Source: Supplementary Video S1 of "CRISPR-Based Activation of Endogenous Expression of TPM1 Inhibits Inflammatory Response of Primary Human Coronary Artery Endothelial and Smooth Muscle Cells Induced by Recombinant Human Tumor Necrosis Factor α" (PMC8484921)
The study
The authors treat cultured primary human coronary artery endothelial cells (pHCAECs) with recombinant human TNFα, an inflammatory cytokine, and examine their activation, actin cytoskeleton, migration and adhesion, and the role of the gene TPM1 (tropomyosin).

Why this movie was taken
It is part of the test of whether this TNFα preparation activates pHCAECs. Human Jurkat T cells, themselves pre-stimulated with TNFα for 2 h, were added to a pHCAEC layer. Two panels: CTRL (left), pHCAECs without TNFα; TNFα 100 ng/ml (right), pHCAECs given TNFα for 24 h beforehand. The caption says upper and lower, but the file shows them left and right. Grey is phase contrast (both cell types); blue is Hoechst 33342 in the Jurkat nuclei. Each panel has an inset at upper left, apparently an enlarged view; the paper does not explain it. Live imaging, 10× objective, after 30 min of co-culture: 2 min at 3.33-s intervals, 36 frames. No scale bar or clock.

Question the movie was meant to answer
How do Jurkat T cells behave on the endothelial layer (shape, attachment, movement), and does this differ between control and TNFα-treated pHCAECs?

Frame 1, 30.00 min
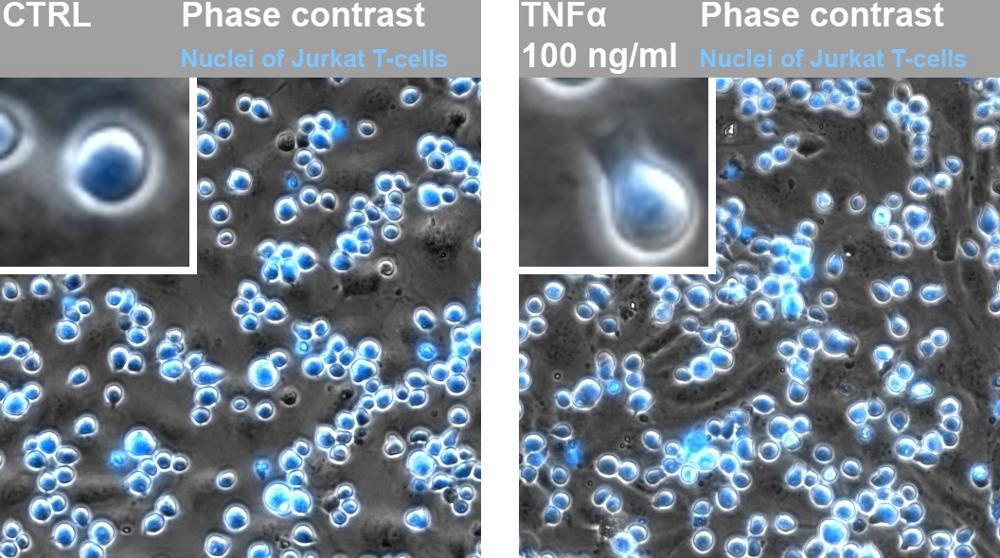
This co-culture models leukocyte capture by inflamed arterial lining: Jurkat T cells have settled onto a coronary endothelial layer, whose flat cells make the faint grey background. In endothelium generally, TNFα acts through NF-κB to raise E-selectin, VCAM-1, ICAM-1 and chemokines. T cells engage VCAM-1 and ICAM-1 through the integrins VLA-4 and LFA-1, then can polarise, spread and crawl. Because the Jurkat cells in both panels had TNFα beforehand, the comparison mainly tests what the endothelium's own 24 h exposure adds. No flow is described, so a cell resting on the layer is not necessarily firmly attached.

At 30 min, T cells lie singly and in clumps on both layers, so contact alone does not separate the conditions. Shape does, at least in the insets. The control cell is a smooth sphere with an unbroken phase halo, as expected of a cell barely spread. The cell on TNFα-treated endothelium is a teardrop: its nucleus sits in the rounded body, while a thin, phase-dark extension without a halo flattens toward the endothelium, probably an actin-driven protrusion. Other T cells there are tapered, but a few control cells are pointed too. One frame cannot show whether the extension is advancing or is a trailing tether.

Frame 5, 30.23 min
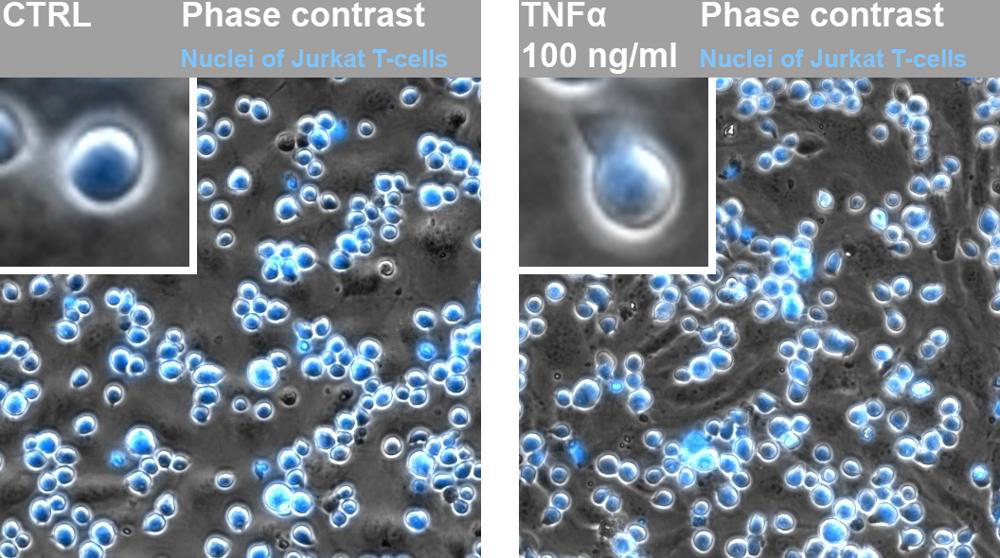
The T cell on TNFα-treated endothelium is moving its body toward its thin extension, which suggests that the extension is the leading edge of a crawling cell. In about 13 s the rounded, nucleus-containing part advances steadily by roughly a third of its diameter, while the neighbouring cell at the inset's edge barely moves, so this is not field drift. The rear follows, and the flat, phase-dark extension stays ahead without obviously shortening. That argues against simple recoil along a trailing tether, although its tip is too faint to exclude this.

In crawling T cells generally, actin polymerisation pushes out the front, integrins anchor it and myosin II contraction brings up the nucleus and rear; that probably happens here. If the cell is about 10 µm wide, its speed is around 15 µm/min, plausible for amoeboid migration.

The control inset cell stays round; its slight shift is shared with its neighbour, so it shows no migration. Across both layers most T cells hold position, so the inset contrast cannot yet stand for the population.

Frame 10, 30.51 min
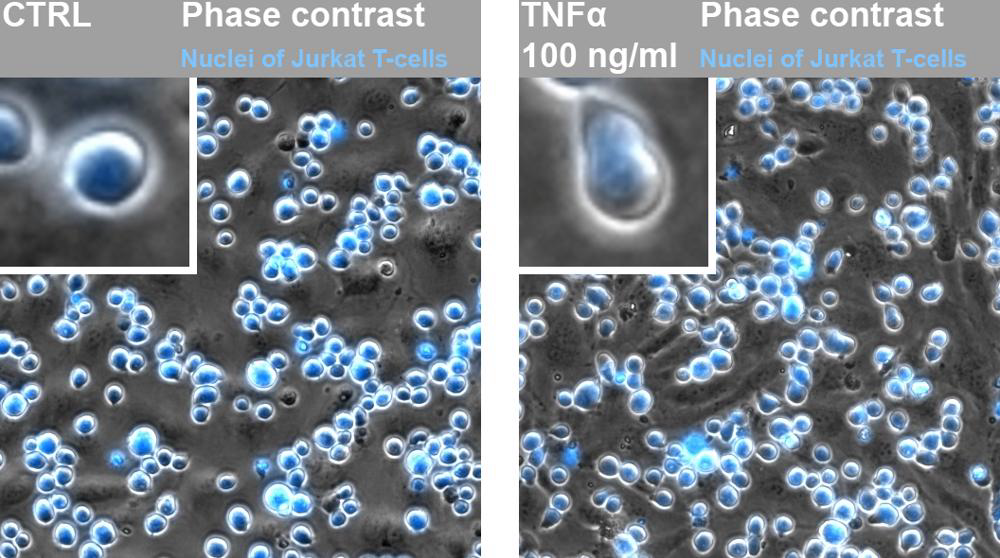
The T cell on TNFα-treated endothelium is now drawing its nucleus into the leading extension, which strengthens the case for crawling, and the tip of that extension reaches the halo of its neighbour. Over about 17 s the extension widens, and Hoechst signal spreads from the round body into what had been a mostly nucleus-free front. A shallow waist briefly separates the two parts before the cell smooths into a pear shape. The nucleus shifts forward by over a quarter of a cell diameter while the rear advances by only about a sixth, slower than before, so the cell elongates as it moves. A recoiling tether should shorten, not broaden and fill with nucleus.

The nucleus is a T cell's bulkiest part, and myosin II contraction behind it probably squeezes it forward while integrins hold the front. The waist could also suggest squeezing through an endothelial gap, but the rear keeps its bright halo and nothing shows the cell passing beneath the layer. In the wider field the neighbour too carries a flat, dark protrusion, on its far side, so the crawler is not the only polarised T cell here.

The control inset cell remains round without a protrusion, although its neighbour moves slightly toward it, and most T cells elsewhere on both layers still hold position.

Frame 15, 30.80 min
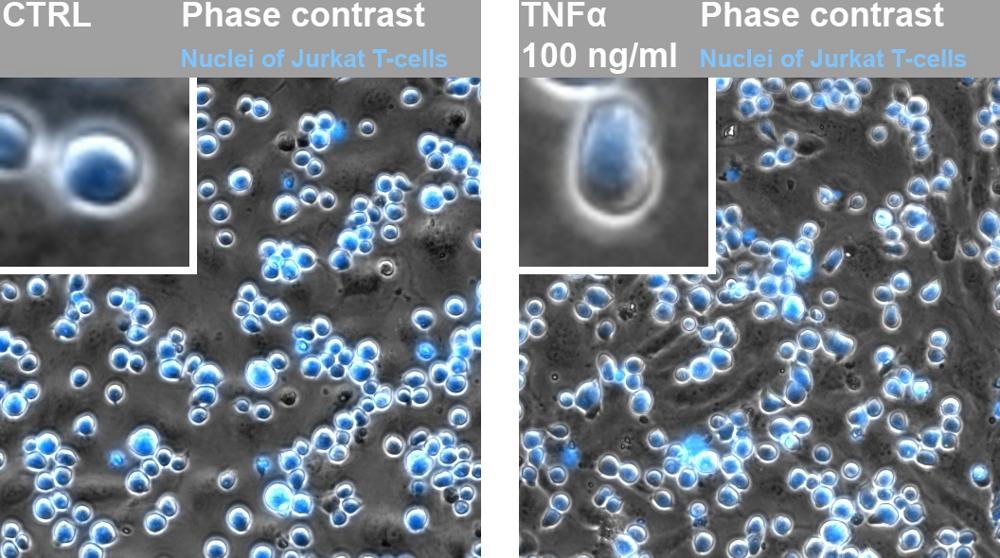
The T cell on TNFα-treated endothelium is completing the transfer of its nucleus into the front, leaving a nucleus-poor rear. Hoechst signal now fills the broadened, low-halo forward part, while the back is a grey crescent inside a bright halo. The waist returns as a one-sided shoulder, then softens as the nucleus passes. In crawling T cells generally, the nucleus sits ahead of a contractile, myosin-rich uropod; this rear may be one, though nothing here marks myosin.

The rear advances only about an eighth of a cell diameter in 17 s, and the front gains no clear ground beside a neighbouring T cell. The earlier estimate of about 15 µm/min therefore describes a brief surge, not sustained speed. The neighbour may be blocking the front, or the cell may be pausing between contractions. It still shows no sign of passing beneath the endothelium.

The control inset cell stays round and unpolarised, but it and its neighbour draw closer by about a seventh of a cell diameter, and their halos join in a bright bridge. This could be the start of contact between the two T cells, or only halos overlapping. Most T cells in both panels remain in place.

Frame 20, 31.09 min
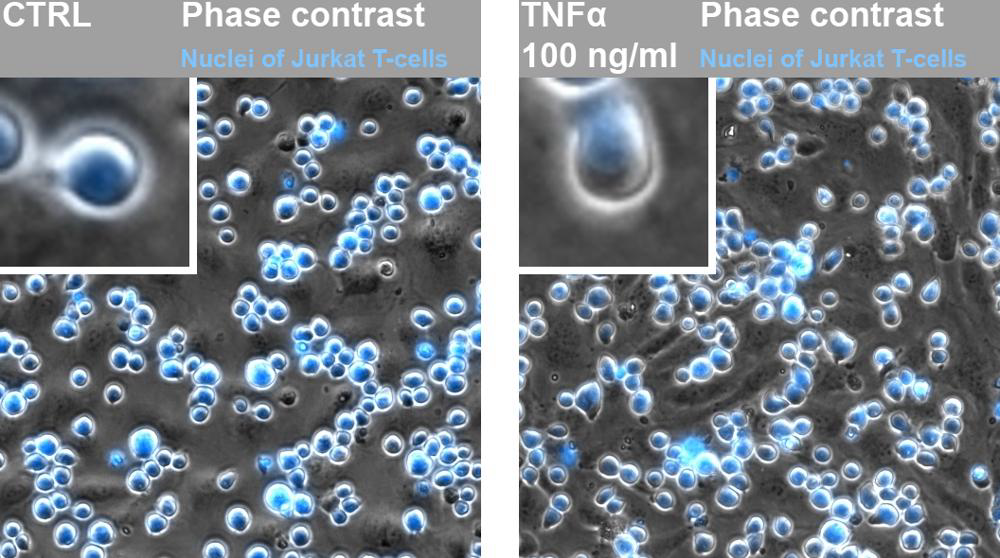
The T cell on TNFα-treated endothelium is crawling on again, now pushing its nucleus-filled front up to its neighbour. At the start the front had its own rounded outline. Over about 17 s its boundary merges with the neighbour's halo, and Hoechst signal extends into the contact zone. The rear follows by roughly a fifth of a cell diameter, faster than in the previous interval, keeping its nucleus-poor crescent and bright halo. This weakens the earlier idea that the neighbour was blocking the front. The cell is probably pressing against it or sliding along or partly under it, with rear contraction still pushing the nucleus forward. The lost outline could simply be overlapping halos, and it is no sign of passage through the endothelium.

The control T cell stays rounded and makes no directed advance, but its neighbour shifts slightly away and its facing side becomes faintly tapered. That probably reflects a stretched cell–cell contact, though a small protrusion is possible. Most other T cells on both layers still hold position.

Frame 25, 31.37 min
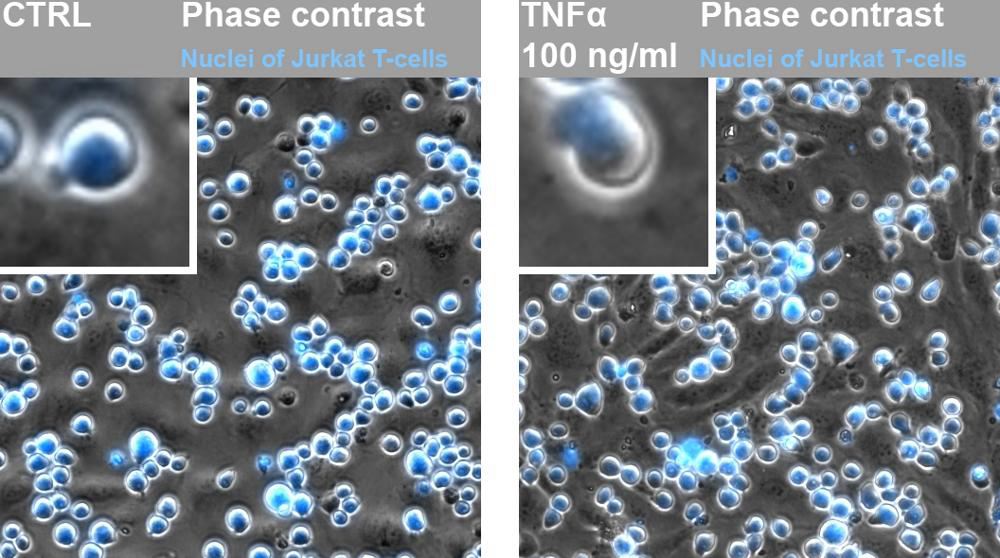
The T cell on TNFα-treated endothelium is turning as it crawls, redirecting its nucleus-filled front along the side of its neighbour. Over about 17 s the Hoechst signal swings away from the cell's former long axis and bulges to one side. The rear advances by a little under a fifth of a cell diameter, close to its pace in the previous interval, and a notch forms between it and the broad, low-halo front. Actin assembly has probably shifted to one flank of the front, with rear contraction pushing the nucleus into it. This favours sliding around the neighbour over simply pressing against it. The rear stays phase-bright, so the cell shows no passage through the endothelium.

The control T cell is not entirely passive. It shifts by about a sixth of its diameter relative to its neighbour, and a small knob appears on the facing side late in the interval. This makes a protrusion or bleb more likely than my earlier stretched contact, but the body stays round with no flattened front. Most other T cells on both layers hold position.

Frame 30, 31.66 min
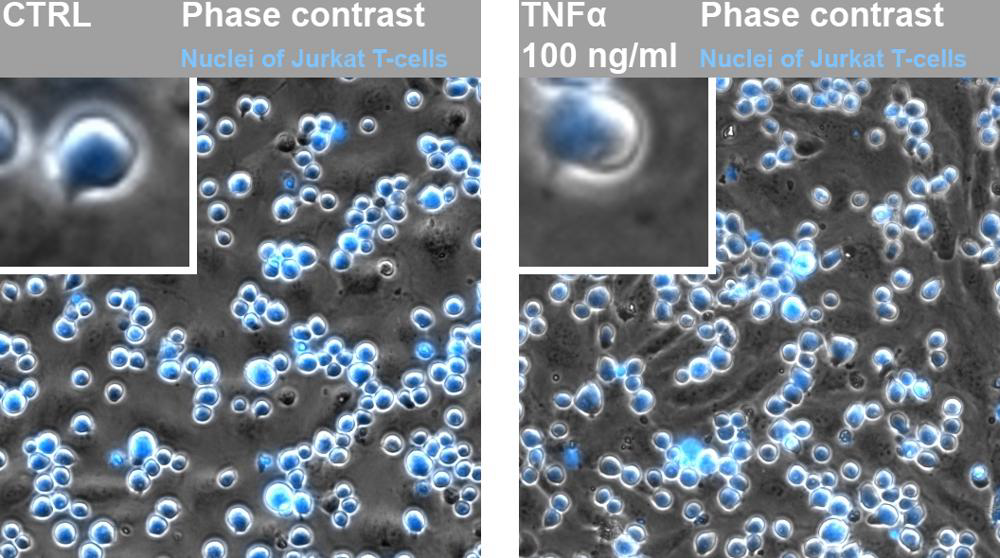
The T cell on TNFα-treated endothelium is completing its turn: its rear swings in behind the redirected front, so the cell realigns along a new axis. Over about 17 s the bright-haloed, nucleus-poor crescent advances by roughly a fifth of a cell diameter and rotates, and the notch between rear and front smooths out. Rear contraction is probably drawing the trailing body into line with the nucleus. Late on, a faint low-halo flare appears beside the nucleus, possibly a new protrusion. The rear remains phase-bright, with no sign of passage through the layer.

The control T cell is now polarising too. Its small knob persists, then broadens into a pointed, low-halo base, with the nucleus-filled body tapering into it, while the bright bridge to its neighbour fades. A bleb that simply retracts, or a stretched contact, now fits less well than an actin-driven protrusion, though the cell barely travels. Untreated endothelium therefore also permits T-cell shape change, perhaps helped by the T cells' own TNFα stimulation; the inset difference is now mainly in displacement. Most other T cells hold position.

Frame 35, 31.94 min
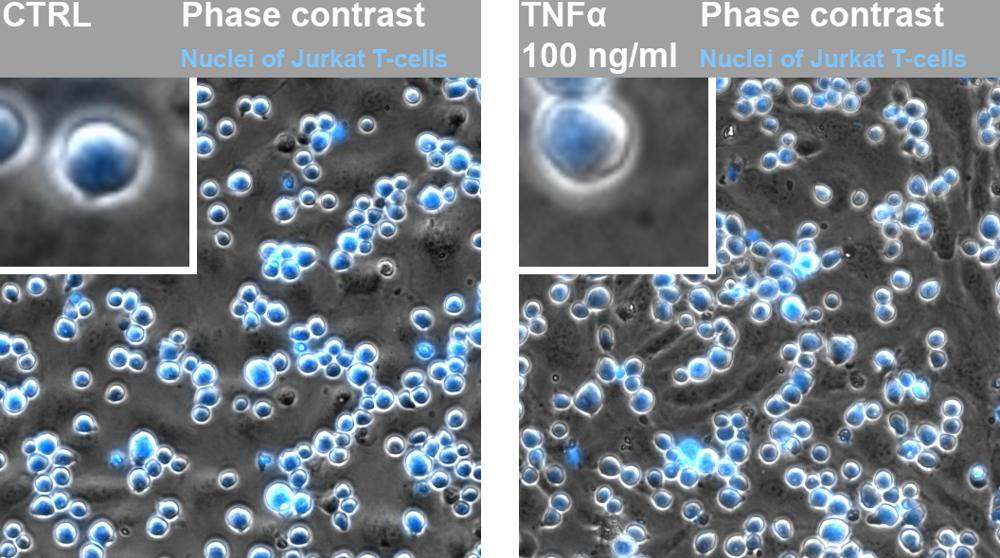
The T cell on TNFα-treated endothelium is withdrawing its leading edge and rounding up beside its neighbour, ending its crawl, at least for now. The faint flare proves to be a brief protrusion: it sharpens into a spike, sweeps along the cell margin toward the rear crescent within about 7 s, then merges into the body. Rearward flow of the actin cortex could carry it there, though rotation of the whole cell would look similar. The rear shifts only about a tenth of a cell diameter, and a bright halo replaces the low-halo front. The nucleus stays off-centre, so some front–rear asymmetry remains.

The control T cell shortens its pointed base without losing it: the point slides along the underside, and the cell stays slightly angular.

Over these two minutes the TNFα inset cell travels about one cell diameter while the control barely moves, but the first is among the farthest movers in its field and the second is typical of its own. Across the fields, about 12% of T cells followed throughout on TNFα-treated endothelium are displaced by more than half a cell diameter, against about 2% on control. Short steps are equally small on both layers; on TNFα they tend to continue in one direction, so displacement accumulates. This fits more persistent crawling on activated endothelium, although it is one field each and crowded cells may push one another.

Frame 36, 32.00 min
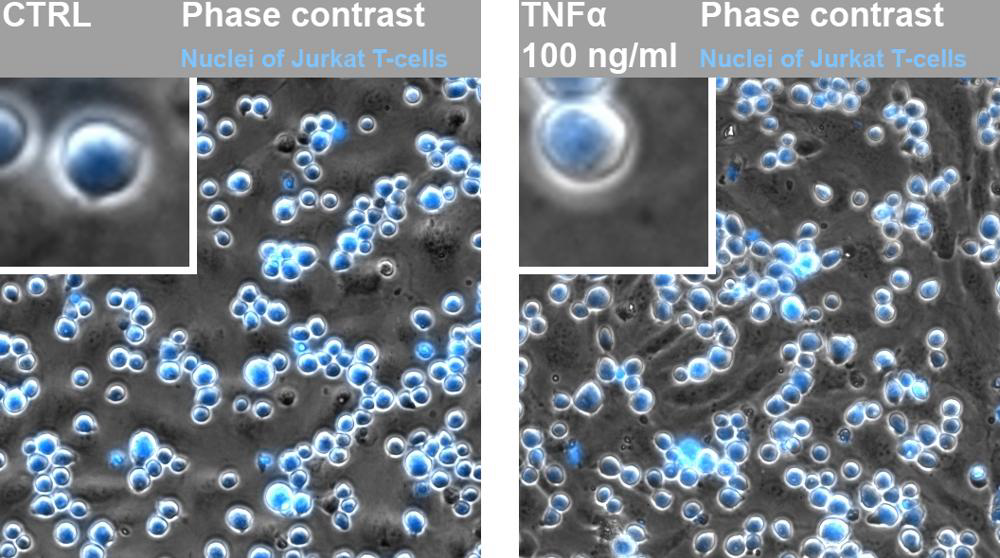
The T cell on TNFα-treated endothelium stays rounded beside its neighbour and does not resume crawling in this last 3 s. Its outline becomes slightly more circular, with a continuous bright halo and no new low-halo front, which fits a cell whose flattened edge has been withdrawn. The nucleus still sits off-centre, leaving a nucleus-poor crescent on one flank. Cortical tension is probably holding the round shape, and a new protrusion could still restart movement.

The control T cell also stays in place. The small point at its base persists, perhaps a protrusion or bleb, but one frame cannot show whether it is growing.

Other T cells on both layers hold position over this step. One T cell elsewhere on the TNFα-treated layer is now elongated and phase-dark with only a thin halo, having been round with a dark knob at 30.00 min. It has probably spread against the endothelium; it could be starting to pass through, but its outline remains clear above the layer. The movie ends without showing any cell complete passage beneath the endothelium.

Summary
Inflamed endothelium displays adhesion molecules and chemokines, which in other work let T cells attach through integrins, polarise and crawl by actin protrusion and rear contraction; in cultured pHCAECs, 24 h of TNFα raises VCAM-1 (PMC13164287). At 30.00 min, the T cell followed on TNFα-treated endothelium was already teardrop-shaped, with a thin, flat extension. Its body surged forward by 30.23 min, its front touched a neighbouring T cell by 30.51 min, and by 30.80 min its nucleus had moved into the broadened front, leaving a nucleus-poor rear. It pressed up to that neighbour by 31.09 min, turned along it by 31.66 min, and rounded up against it by 32.00 min, keeping its nucleus off-centre. Movement was fastest at first, slowed as the nucleus shifted, then went on at a modest pace before stopping: about one cell diameter net. The T cell followed on control endothelium was round at first. It formed a pointed base around 31.66 min and shortened it, moving little. Most other T cells on both layers stayed close to where they began, but more of them travelled on TNFα. None completed passage beneath the endothelium, though one there became elongated and phase-dark by 32.00 min.

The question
The movie answers partly. In the insets, the T cell on TNFα-treated endothelium elongates, crawls and turns (30.00, 30.51, 31.09 and 31.66 min), whereas the control cell stays mostly round and nearly stationary, with only a small late point (31.66 and 32.00 min). The insets exaggerate the contrast: the TNFα cell is among the farthest movers in its field, the control cell is typical. Across cells followed from 30.00 to 32.00 min, 15 of 124 on TNFα moved more than half a cell diameter, against 3 of 137 on control, and median displacement was about a quarter and a sixth of a diameter. This supports greater T-cell displacement on activated endothelium. Shape differs less: pointed or elongated cells were about as frequent on both layers (11 and 8 of 55 sampled). Attachment strength cannot be judged because there is no flow or wash. Cells in one field are not independent and clumped cells may be pushed, so replicate wells are needed.

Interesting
First, the crawling T cell moved its nucleus into the front while its rear slowed (30.51–30.80 min). Nuclear transport may limit the pace of crawling. The shift is clear, the cause uncertain. Myosin II inhibition with blebbistatin, in cells carrying actin and myosin reporters, would test it.

Second, this cell turned and rounded up against another T cell (31.09–32.00 min). Contact between T cells, perhaps LFA-1 binding ICAM-1, may stop crawling and seed the clumps seen on both layers. Confidence is low: it is one encounter, the cell kept crawling for about a minute after first touching (30.51 min), and the neighbour was moving too. Sparse seeding and LFA-1 blockade, with tracking of many encounters, would test it.

Third, T cells on both layers take equally small steps over 17 s and form points about equally often, yet steps on TNFα tend to continue in one direction while those on control do not (30.00–32.00 min). Activated endothelium may add traction or stable polarity rather than switch on probing, which the T cells' own TNFα exposure might cause. The displacement difference is fairly certain for these two fields, the mechanism a guess. Lifeact imaging, unstimulated Jurkat cells and VCAM-1 or ICAM-1 blockade would separate these explanations.

